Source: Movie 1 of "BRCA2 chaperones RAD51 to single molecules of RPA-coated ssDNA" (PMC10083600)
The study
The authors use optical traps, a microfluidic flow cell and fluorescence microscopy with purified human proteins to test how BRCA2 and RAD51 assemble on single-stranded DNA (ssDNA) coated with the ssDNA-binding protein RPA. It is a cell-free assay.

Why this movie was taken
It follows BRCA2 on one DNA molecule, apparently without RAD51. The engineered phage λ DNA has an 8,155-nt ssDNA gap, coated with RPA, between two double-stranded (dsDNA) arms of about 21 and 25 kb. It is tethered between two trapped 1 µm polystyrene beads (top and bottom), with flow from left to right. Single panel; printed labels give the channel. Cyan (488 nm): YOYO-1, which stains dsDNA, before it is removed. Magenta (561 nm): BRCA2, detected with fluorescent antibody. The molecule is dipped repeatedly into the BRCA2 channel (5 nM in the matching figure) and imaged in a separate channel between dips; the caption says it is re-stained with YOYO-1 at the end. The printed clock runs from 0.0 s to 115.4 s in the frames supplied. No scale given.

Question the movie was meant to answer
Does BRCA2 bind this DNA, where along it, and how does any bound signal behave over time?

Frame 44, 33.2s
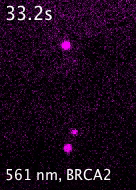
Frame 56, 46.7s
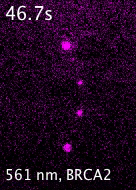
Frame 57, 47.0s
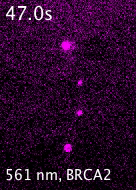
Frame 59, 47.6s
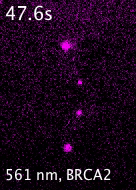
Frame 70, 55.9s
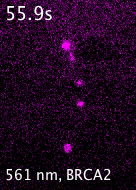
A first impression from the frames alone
The lower BRCA2 signal advances inward in similar-sized steps, one per unrecorded interval. Seen: as a fraction of bead-to-bead height, measured from the lower bead and read from the contact sheets, the lower signal sits at about 0.16 (30.7-33.2 s), 0.24 (38.4-41 s), 0.345 (46.1-48.3 s) and 0.43 (53.8-63.9 s). It holds still within each burst and moves about 0.08-0.11 between bursts. Constant drag during imaging should have produced some motion within bursts and did not. Inference: something in the probable dip mobilises bound BRCA2, such as transfer drag, a different buffer, or free BRCA2 or antibody loosening contacts. A complex on duplex would then ratchet toward the low-tension apex and the gap. Loss and rebinding further in each time is possible, but needs three same-direction replacements.

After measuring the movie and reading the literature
BRCA2 spot moves inward between dips, already reported
On one DNA molecule, one BRCA2 spot reappeared closer to the single-stranded gap after three of four dips and stayed still while filmed, which the authors already show and call apparent sliding.

The cause proposed by the first reader cannot be tested here: nothing was filmed during the dips, and there are no mock dips or reversed flow. The one available check went against a general dip effect. Across five other foci or clusters, 0 of 19 focus-by-dip comparisons moved more than 2.3 px, against 3 of 4 for the lower focus.

The observation itself holds. BRCA2 helps load RAD51 at single-stranded gaps, and here one BRCA2/antibody focus on the lower duplex arm lies closer to the gap after each of three dips: height fractions 0.155, 0.232, 0.342, 0.430, then 0.427. Contour steps are 8.3, 11.6 and 9.0 px. It shows no inward motion in 5 of 5 bursts; in one it drifts slightly backward, 0.44±0.17 px. The beads are fixed, an upper focus stays put during the last step, and all foci lie on one arc, so DNA slack or drift is not the reason.

That it is one complex is likely but inferred: brightness is similar and vacated sites are mostly dark. Rebinding further in remains a serious rival. Most other foci do not move across dips, and two sites on the path are occupied again later, at about 123 and 111-112 px, a coincidence of about 1% if sites were random, though chosen after the fact. Equal step size rests on three steps and is weak.

Constant sliding under steady flow would give about 3 px per burst and is not seen. Free diffusion at the published 0.040 µm²/s fits neither the stillness nor, easily, the long steps, using an assumed pixel size. Intermittent sliding, with pauses during imaging, remains open. The march ends by 53.8 s; by 69.1 s new bright foci lie behind it and by 76.8 s there is one broad focus at 111 px. Which point is the junction is unresolved. Not all foci are strictly static: the 82 px focus relaxed about 3 px during one burst.

The finding is already in the paper. The Movie 1 legend says BRCA2 appears to slide between 32 and 64 s toward the junction, and Supplementary Fig. S1 boxes this focus as 'apparent sliding between successive imaging frames'. Nearest independent work, PMC7615647, shows BRCA2 sliding on duplex and stopping at junctions. What is left is a caveat on one focus: the sliding was never caught while imaging. Movies 2 and 3 have no BRCA2, and the second molecule in Fig. 1D shows no obvious march.

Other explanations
1. LOSS AND REBINDING FURTHER IN (about 0.3).
For: free BRCA2 at each dip; other foci appear; most other foci do not move across dips; sites on the path are re-occupied, at 123.2-123.6 (within 0.4 px; chance about 7%) and 111.0-111.2 near 112.3 (chance about 19%), both by chance about 1%, chosen after seeing the data; the paper calls dsDNA binding labile.
Against: three matched losses and gains, in order, similar in brightness.
2. PASSIVE 1D DIFFUSION with arrest (about 0.1).
For: published mean D 0.040 µm²/s and a static class.
Against: at an assumed 0.16 µm/px steps are about 1.3-1.9 µm against rms 0.64 µm in 5.2 s (z 2.1-2.9), all one way; that D predicts about 1 px rms per frame, but SD is at most 0.25 px. Needs switching between stuck and mobile states; if so, this remains open.
3. STEADY SLIDING 'in the direction of flow' (authors' wording). About 9 px per 7.7 s predicts about 3 px inward per burst; 0 of 5 bursts show it. Survives only as intermittent sliding that pauses in all 5 bursts.
4. DNA GEOMETRY OR DRIFT (below 0.03). Beads fixed; the 82 px focus changes 0.16 px while the lower focus moves 9 px; foci fit one arc within 0.4 px.

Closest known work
PMC10083600 (source; opened): the same focus, molecule and times, reported as apparent sliding to the junction. Left over: numbers for stillness inside bursts and for immobility of other foci across dips.
PMC7615647 (Belan et al., Mol Cell 2023; opened by passages; nearest independent paper): BRCA2 and BRCA2-RAD51 slide on duplex arms of gapped DNA, often stop at ss/dsDNA junctions, mean D 0.040 µm²/s, with slow/static and mobile populations. Same: duplex sliding, junction arrest, static class. Differs: 1D diffusion with linear MSD, not directed jumps between dips.
PMC11358013 (FANCD2-FANCI) and PMC9756111 (Smc5/6): search abstracts only, not opened; other proteins that diffuse on dsDNA and stall or accumulate at junctions.

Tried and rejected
Drift, bead rotation, DNA shape change: rejected for the march. Repeated frames: none in the BRCA2 bursts.
General mobilisation by dips: not supported, 0 of 19.
Went against simple readings: the 82 px focus shifted 2.3 px up in burst 8 and back by burst 9, and relaxed from 79.4 to 82.6 px within burst 11, and the near-top focus varied by up to 2.3 px between bursts, so small reversible movements occur, some of them while imaging; cause not pursued. The lower focus drifted 0.44±0.17 px backward in burst 7.
Junction position on destained DNA: unresolved. About 7% arm shortening with an unchanged gap puts it near 45 px contour (arrest point 46 px); 28% YOYO-1 lengthening would put it near 38 px (the later cluster), leaving the arrested focus inside the gap (inference). After re-staining the one surviving focus is at y 102.5, beside the lower duplex tip at about 103-104; which earlier focus it was is unknown.
Search for drag-driven transport between channels: nothing relevant.

